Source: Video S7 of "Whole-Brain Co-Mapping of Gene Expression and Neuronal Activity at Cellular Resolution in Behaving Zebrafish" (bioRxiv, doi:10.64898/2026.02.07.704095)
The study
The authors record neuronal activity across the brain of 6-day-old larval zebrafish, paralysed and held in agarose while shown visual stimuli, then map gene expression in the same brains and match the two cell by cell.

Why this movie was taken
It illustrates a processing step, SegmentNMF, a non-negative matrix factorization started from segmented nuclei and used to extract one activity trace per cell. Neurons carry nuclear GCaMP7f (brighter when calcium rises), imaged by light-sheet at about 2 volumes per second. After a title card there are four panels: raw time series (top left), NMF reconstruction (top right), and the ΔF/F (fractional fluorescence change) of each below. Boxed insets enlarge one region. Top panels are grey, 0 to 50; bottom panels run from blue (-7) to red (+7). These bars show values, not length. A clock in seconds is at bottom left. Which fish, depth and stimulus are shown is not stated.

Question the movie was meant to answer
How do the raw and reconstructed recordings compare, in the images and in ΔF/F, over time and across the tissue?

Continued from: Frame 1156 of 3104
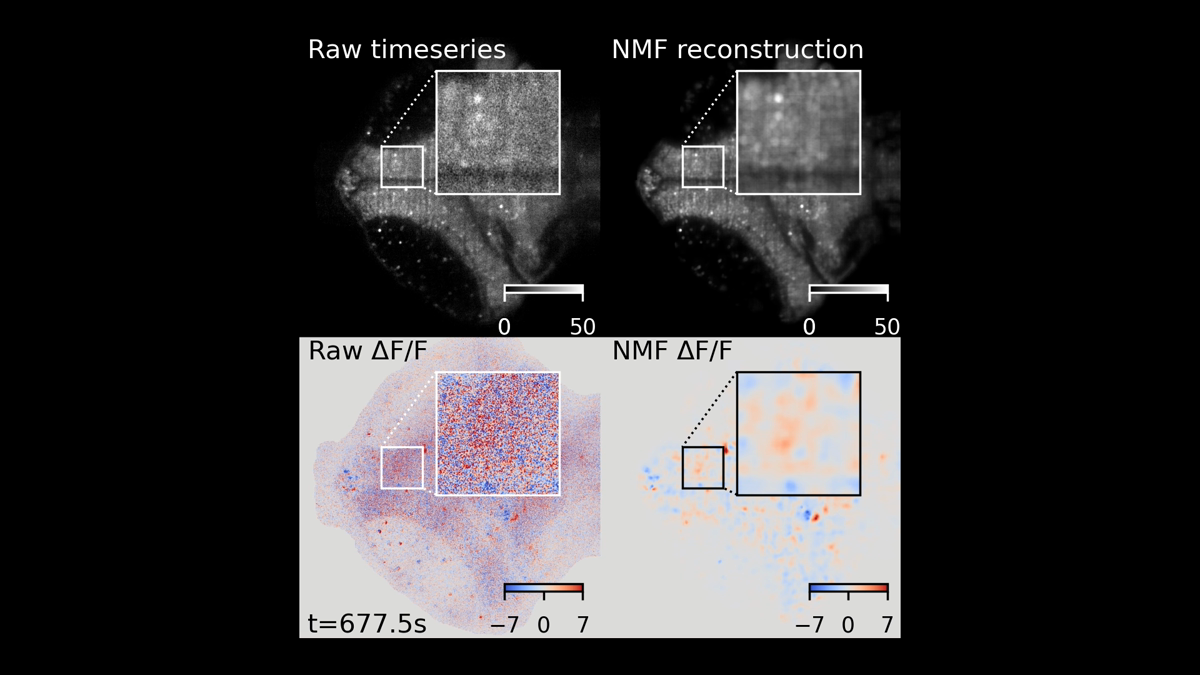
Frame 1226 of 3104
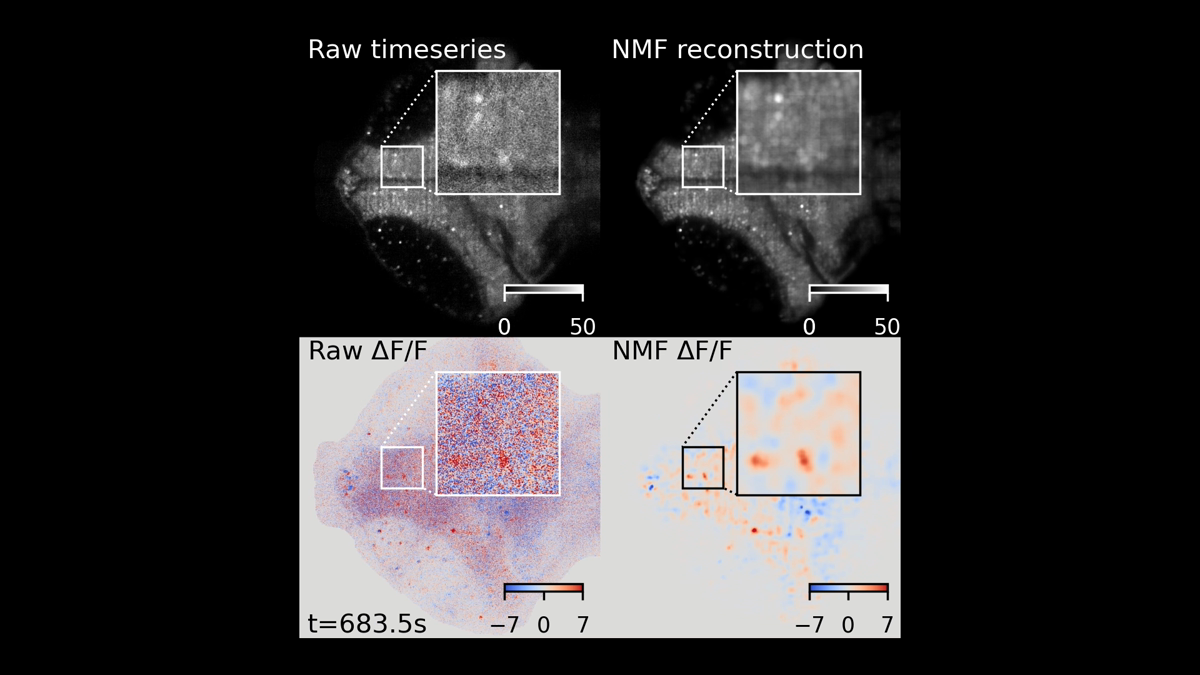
A fourth burst recruits neurons on both sides of the forebrain midline and toward the region behind the eye, and has largely subsided by 683.5 s. In the enlarged region, the midline site nearer the forebrain tip and the touching pair both become strong between 678 and 679 s, as in the first burst; the second and third waves had each favoured one of them. The two sites therefore seem to respond to overlapping but different inputs. Surrounding cells rise only weakly, and most tip cells stay below baseline, so membership again differs from the third wave. Both sites fade slowly from about 681 s, while one cell nearer the eye stays strong.

This peak, near 680 s, comes about 16.5 s after the third. The first four peaks are thus 16.5 to 18 s apart, close to the stimulus spacing marked elsewhere in the study, which strengthens the case for visually driven responses.

Farther back, the high half of the adjoining pair fades through 681 s and is gone by 683.5 s, while cells around the low half fall further; reduced firing or inhibition could explain this. By 683.5 s raw ΔF/F barely resolves the forebrain sites, whereas the reconstruction still follows their decay.

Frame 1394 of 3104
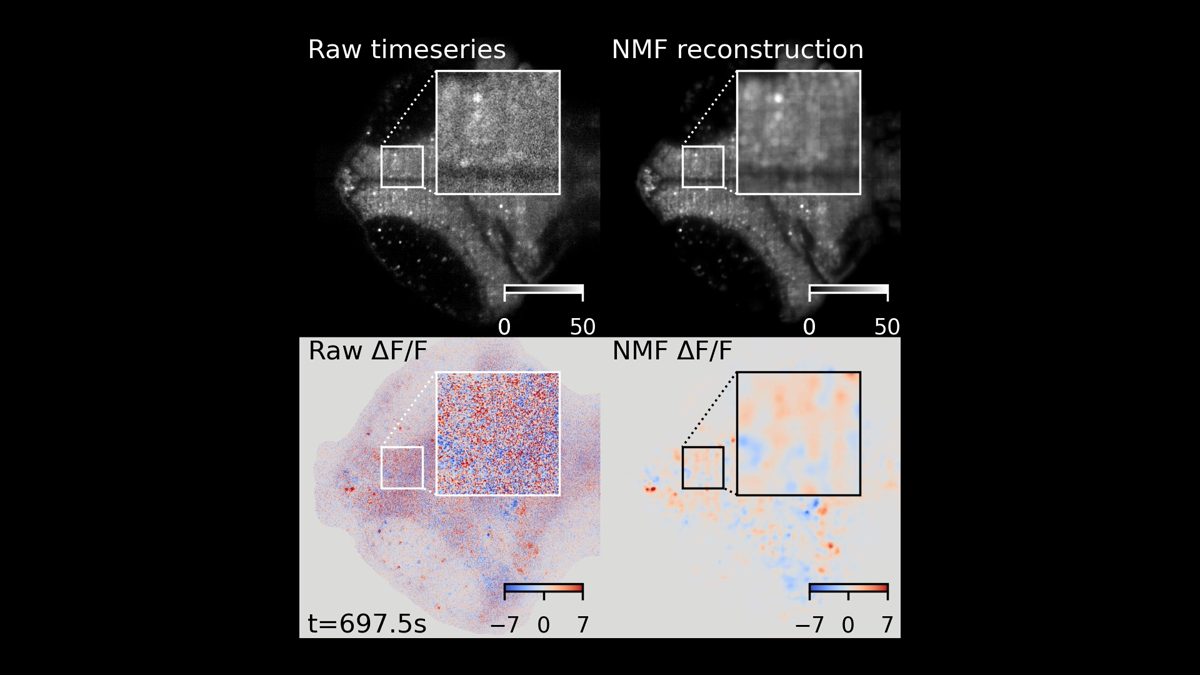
A fifth burst recruits the forebrain hemisphere opposite the one that dominated the first. The midline sites active at 683.5 s are no longer distinct when, at 687 s, a dense cluster across the midline turns on; it peaks at 687.5 s. This weakens the tilted-plane explanation for the first burst's one-sidedness, because the plane clearly contains responsive cells on both sides. Inhibition between hemispheres or separate inputs could produce such switching. Peaking only about 7.5 s after the fourth, this burst falls between the beats of the roughly 17 s series, so it may be internally generated or follow another event rather than the same stimulus series.

The cluster fades sharply by 689 s, then slowly until about 695.5 s. The enlarged hemisphere dips below baseline with the first drop, so part of it may be shared inhibition or dimmer illumination rather than calcium clearance. By 697.5 s that hemisphere is weakly elevated in elongated streaks, unlike discrete nuclei and possibly illumination-related.

Meanwhile, two tip neurons become strongly active between 695.5 and 697.5 s, about 17 s after the fourth burst began, and a few cells farther back rise. Both ΔF/F versions show the hemispheric switch and the tip rise.

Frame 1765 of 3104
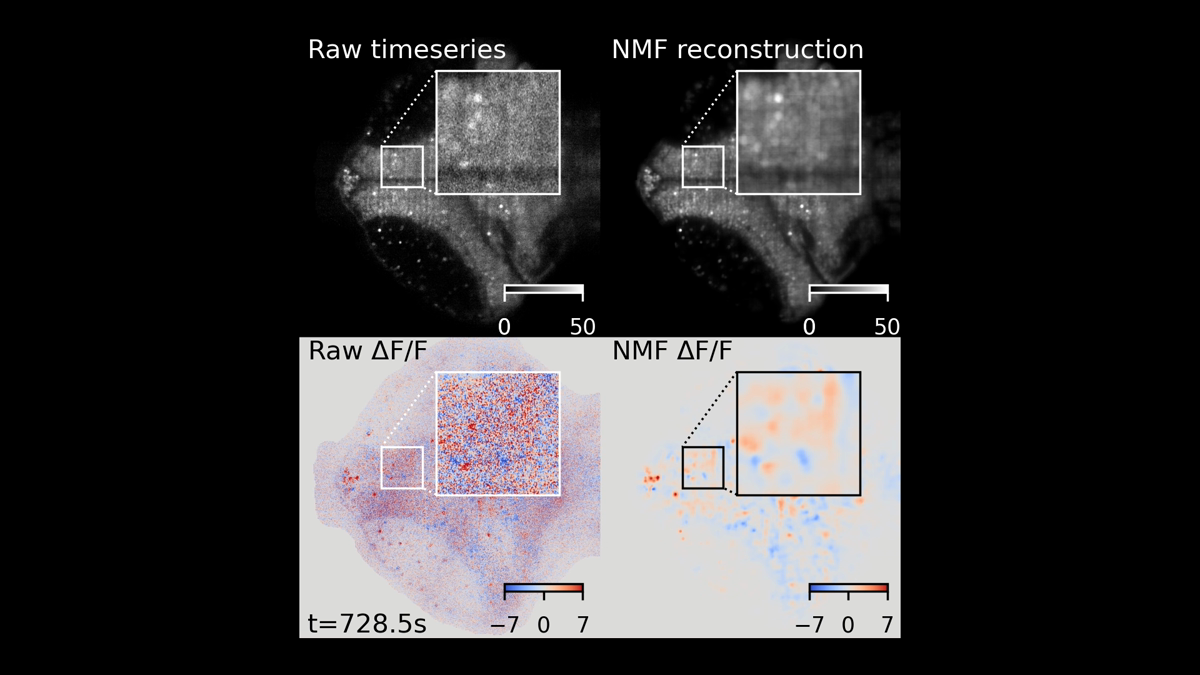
A sixth burst again recruits the forebrain hemisphere opposite the enlarged region, and activity then moves to cells behind the eye. At 703 s strong activity is confined mainly to a few cells beside the midline farther back. At 709.5-710 s a compact forebrain group switches on while the posterior cells stay strong. The forebrain group weakens by 712.5 s, and a second recruitment peaks at 715-717 s, most strongly in a cluster along the band behind the eye and at the posterior site, with only slight elevation in the enlarged hemisphere. Scattered foci remain at 720 s. The change of place suggests separate inputs rather than one long event.

The enlarged hemisphere stays mostly below baseline around 710 s, so brain-wide brightening cannot explain the burst. Inhibition across the midline is possible, but so are separate inputs or uneven illumination.

By 728.5 s several tip neurons are strongly active, probably through separate input. The enlarged region turns weakly positive, again partly in a streak, but a spot near the midline stays low. It coincides with the touching pair that fired in earlier bursts, so these neurons are probably just quiet, below an average that includes their own bursts; the level is also lower than before those bursts, so resting activity may have fallen. Both ΔF/F versions show the bursts and the tip rise.

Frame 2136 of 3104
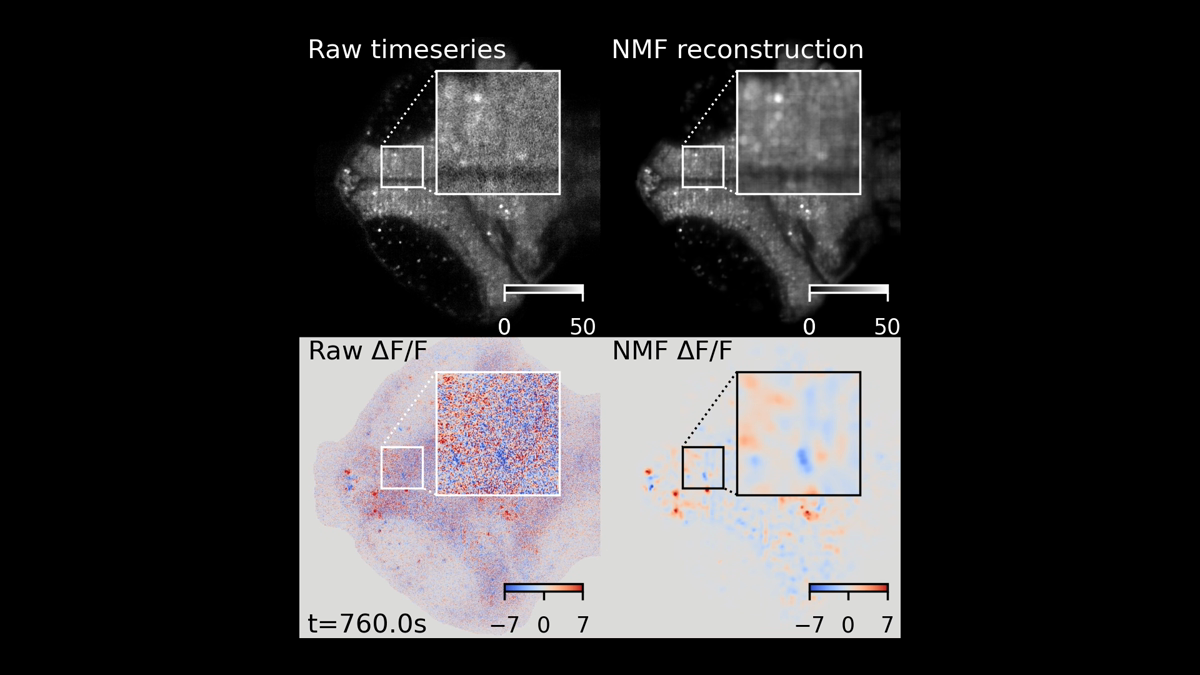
A seventh burst starts abruptly between 747 and 748 s and recruits the forebrain tip, a group between the tip and the enlarged region that includes cells at its tip-facing edge, and two groups farther back. It follows a quieter phase: the tip weakens by 733-734 s while a posterior cluster falls well below baseline, then tip cells become strong again from 735 s and a few posterior cells rise by 741 s. This posterior shift from low to high could reflect release from inhibition, or different neighbouring cells taking over.

During the burst much of the tissue is also weakly elevated, which may be shared drive or brighter illumination, but the strong foci are too local for illumination alone. By 754.5 s the posterior groups have mostly faded. At 760 s, strong activity is confined to a few tip and midline cells, beside others below baseline.

The touching pair near the midline stays low for most of this interval: it is about as low at 736 s as at 760 s, with a brief rise near 751 s. Raw ΔF/F averaged over these nuclei shows the same lows, so they are real quiet periods, not a product of the reconstruction. The burst begins near a multiple of 17 s after the first one, which would fit a further stimulus in the series.

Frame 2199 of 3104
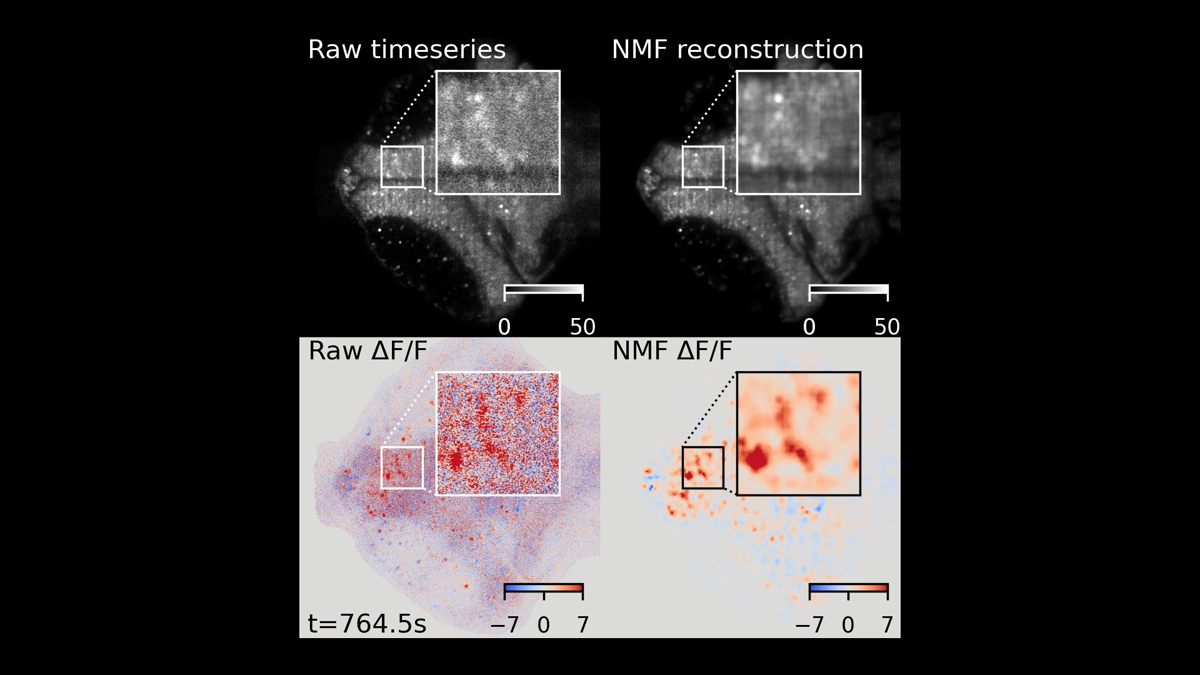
An eighth burst abruptly recruits the forebrain, most strongly in the enlarged hemisphere, while the groups active before it quiet down. Following the displayed clock, tip activity weakens by 763 s and the enlarged neurons are still near or below baseline at 763.5 s. At 764 s many have already risen, led in strength by a patch near the midline at the tip-facing edge, and at 765 s they are higher still. Onset within about half a second, despite the slow nuclear sensor, suggests strong, nearly synchronous firing from shared input or recurrent excitation.

The tip-facing patch is the site that led the first and third events, and the low site that now turns positive is the touching pair. The burst begins 137 s after the first one and recruits the same two midline sites with the same abrupt onset. Eight stimuli about 17 s apart, as marked in the study's averaged traces (Video S8), would take about that long, so this is probably the return of the same stimulus.

Cells across the midline rise too, while several tip cells and the previously active posterior site are below baseline, ruling out brain-wide brightening. The strongest patch also brightens in raw fluorescence, and raw ΔF/F shows the same foci. The reconstruction therefore preserves the onset's timing and place, but the diffuse elevation between foci could be weak firing or light spread from neighbours.

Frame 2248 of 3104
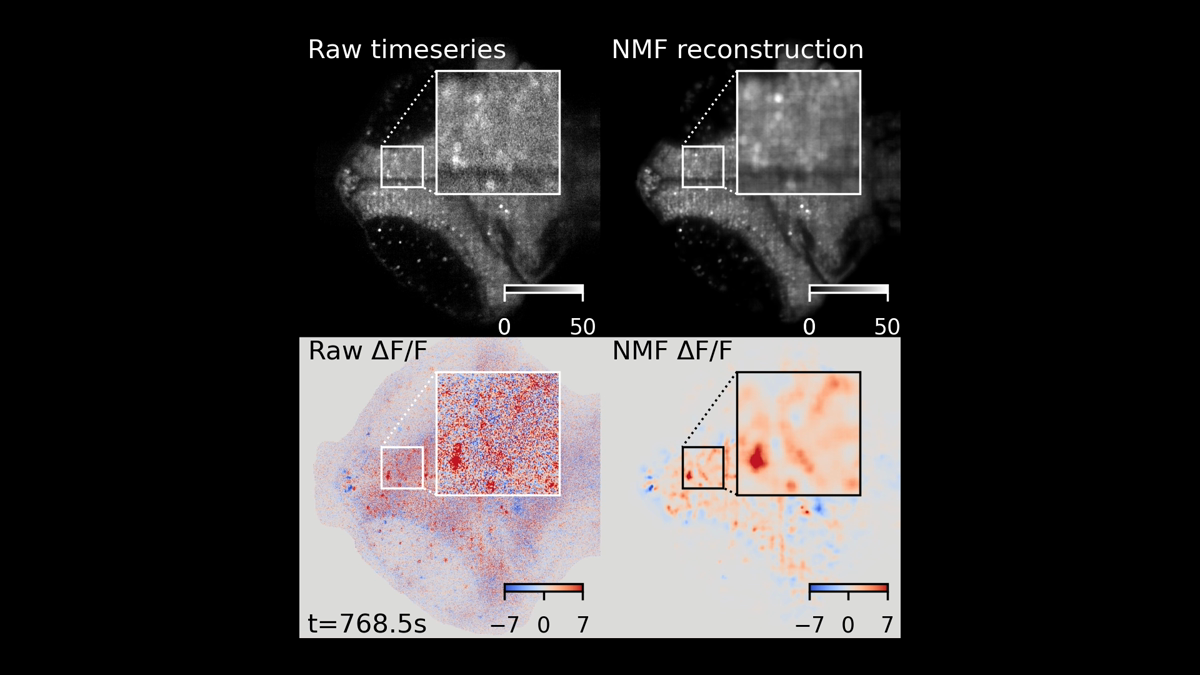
The eighth burst peaks across the enlarged hemisphere at about 765.5 to 766 s, roughly 2 s after onset, then collapses faster in most neurons than in one dominant group. Several patches beside and away from the midline remain strong at 766.5 s, but by 768 s most are only weakly elevated. The patch at the tip-facing edge still saturates ΔF/F at 768.5 s over a smaller area. In reconstructed fluorescence, where it is not clipped, it falls to half its peak in about 3.5 s, as it did after the first burst, so its long saturation mostly reflects a larger peak. The shared drive was therefore probably brief.

As this forebrain activity fades, the weaker response across the midline fades with it, while tissue toward the region behind the eye turns weakly positive near 767-768 s, with a strongly low patch farther back beside a few active cells. That could be delayed drive with local inhibition, but its partly streaked pattern leaves illumination possible.

Raw ΔF/F confirms the dominant patch and a smaller midline focus. The reconstruction exposes the residual elevation, but does not settle whether that is neuronal.

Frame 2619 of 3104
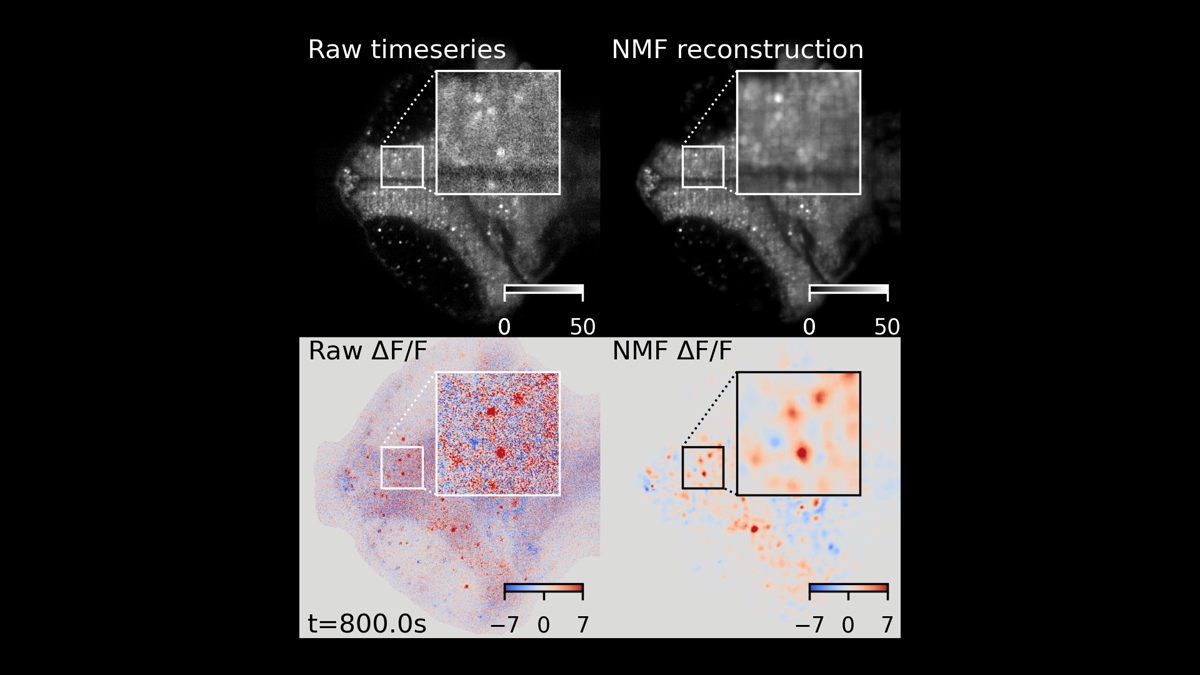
A ninth burst recruits the enlarged forebrain neurons for several seconds, and after a lull fewer fire again. The dominant group from the eighth burst is no longer distinct by 773.5 s. At 780 s the enlarged region rises together; by 780.5 s the touching midline pair is strong, and it stays high until about 786 s while cells farther from the midline and along the band behind the eye join. The tip-facing site of the eighth burst takes little part. This is the membership of the second wave, whose onset was 137 s earlier, so the sequence of events is repeating, probably because the visual stimuli do. Most cells have faded by 790 s.

Farther back, a cluster sits well below its average during this burst, then partly recovers; loss of tonic drive or inhibition could explain it.

By 798.5 s a compact group near the band behind the eye is strong. At 800 s one member of the pair is strong and the other much weaker, alongside separate enlarged cells, 137 s after the third wave. Here the tip-facing site responds far less than it did then, so the repeat is not exact. At 790 s the other member of the pair was the stronger remnant, so the two probably share burst input without being locked together. Raw and reconstructed panels agree on this order, so the reconstruction keeps separate time courses for touching neurons, although it fuses them when both saturate.

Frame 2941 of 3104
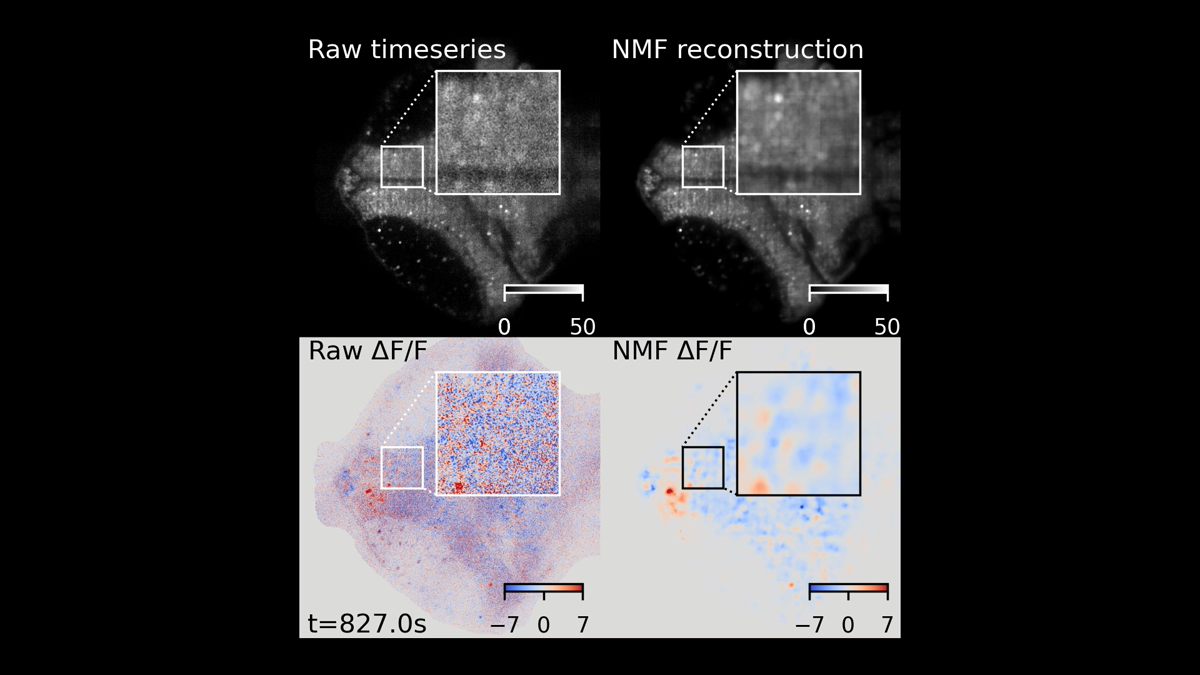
A tenth burst briefly recruits the enlarged neurons, and activity then shifts across the midline toward the forebrain tip. The scattered cells of 800 s mostly fade by 803.5 s and are gone by 808.5 s. One cell, behind the touching pair, fires briefly and alone near 806 and again at 815 s. From 816 s the pair and the site nearer the forebrain tip rise together, peaking at 817-818 s, and by 821.5 s none stands out. This is the membership of the fourth burst, which began about 137 s earlier, so a third event of the earlier series has now returned with recognisable cells. The solitary cell keeps no such schedule and is probably driven internally.

The sites fall to half their peak in about 2.5-3.5 s. Most earlier bursts fell nearly as fast, at about 3-5 s, so their longer visible tails came mainly from larger peaks, with continued firing needed only for the slowest.

The posterior cluster stays low before, during and after this burst, so its level does not track the forebrain bursts; prolonged loss of tonic firing would fit.

By 827 s, the last time point, a compact group near the tip is strongly active across the midline, while the enlarged hemisphere is slightly below baseline, perhaps through separate input, inhibition or slightly dimmer light. Raw ΔF/F confirms both the burst and the shift. The reconstruction again fuses the pair.

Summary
Firing admits calcium, which reaches the nucleus and brightens GCaMP7f, so each nucleus reports its neuron's activity over seconds. From 600 to 827 s, activity in this brain alternated between small groups and brief collective bursts. Two cells took turns at 603-622 s. A forebrain group on one side of the midline then rose in two steps, at 622.5 and 627 s, the second within half a second. Wider waves peaked at 645.5 and 663.5 s and a fourth burst at 680 s. The opposite hemisphere dominated at 687.5 and 710 s, cells behind the eye at 716 s, and the tip and posterior groups at 748-751 s. Bursts starting at 764, 780, 799 and 816 s followed those of 627, 643, 662 and 678.5 s by about 137 s and reused many of the same cells. That order fits the eight stimuli about 17 s apart marked in the study's averaged traces (Video S8), so most forebrain bursts are probably visual responses, although this movie does not show the stimuli. Half-decay times at the main midline sites were mostly 2.5-5 s.

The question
Largely yes for place and timing, less so for size. Both ΔF/F versions show the same midline foci at 627.5 s (frame 554) and the shift toward the tip at 827 s (frame 2941); the three main midline sites correlate at 0.97-0.98 between raw and reconstructed fluorescence, with no lag. Frame-to-frame pixel noise falls about sixfold, exposing weak changes such as the quiet midline pair at 760 s (frame 2136). Averaged over a nucleus and its surround, the reconstruction keeps about 75 to 107% of a burst's rise, but at the core of the tip-ward nucleus only about 60 to 85%, so sharp peaks are blunted. It also blurs and fuses neighbours (frame 554), retains tissue-wide and streaked changes, and leaves blank some foci over the eye that raw ΔF/F shows (frame 1156). ΔF/F saturates in bursts, so peak size has to be read from the fluorescence panels. ΔF/F is drawn relative to each location's average and in units close to raw brightness, so "below baseline" often just means quiet. No extracted traces are shown.

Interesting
First, the midline sites repeat their activity after 137 s (correlation 0.81-0.91), whereas two neighbouring enlarged cells do not (0.2-0.3). Stimulus-driven and internally driven neurons may therefore lie side by side. I am confident of the repeat, but the movie covers less than two cycles. Aligning traces to stimulus times and recording without stimuli would test the cause.

Second, the repeat is not exact. The tip-ward site fired strongly at 663 s but weakly at 800 s, and the opposite-hemisphere burst at 687.5 s had no counterpart at 824.5 s. Adaptation or internal state may change the responses, or that burst may have been spontaneous. I am fairly sure of the difference but not of its cause; many more cycles would decide.

Third, the touching midline nuclei brightened together in bursts but unequally at 790 and 800 s, and the tip-ward site joined only some of their bursts. They may share input while differing in other inputs or in cell type. I am moderately sure, because neighbouring signals overlap. Higher-resolution imaging, followed by matching each nucleus to its gene expression, would test this.

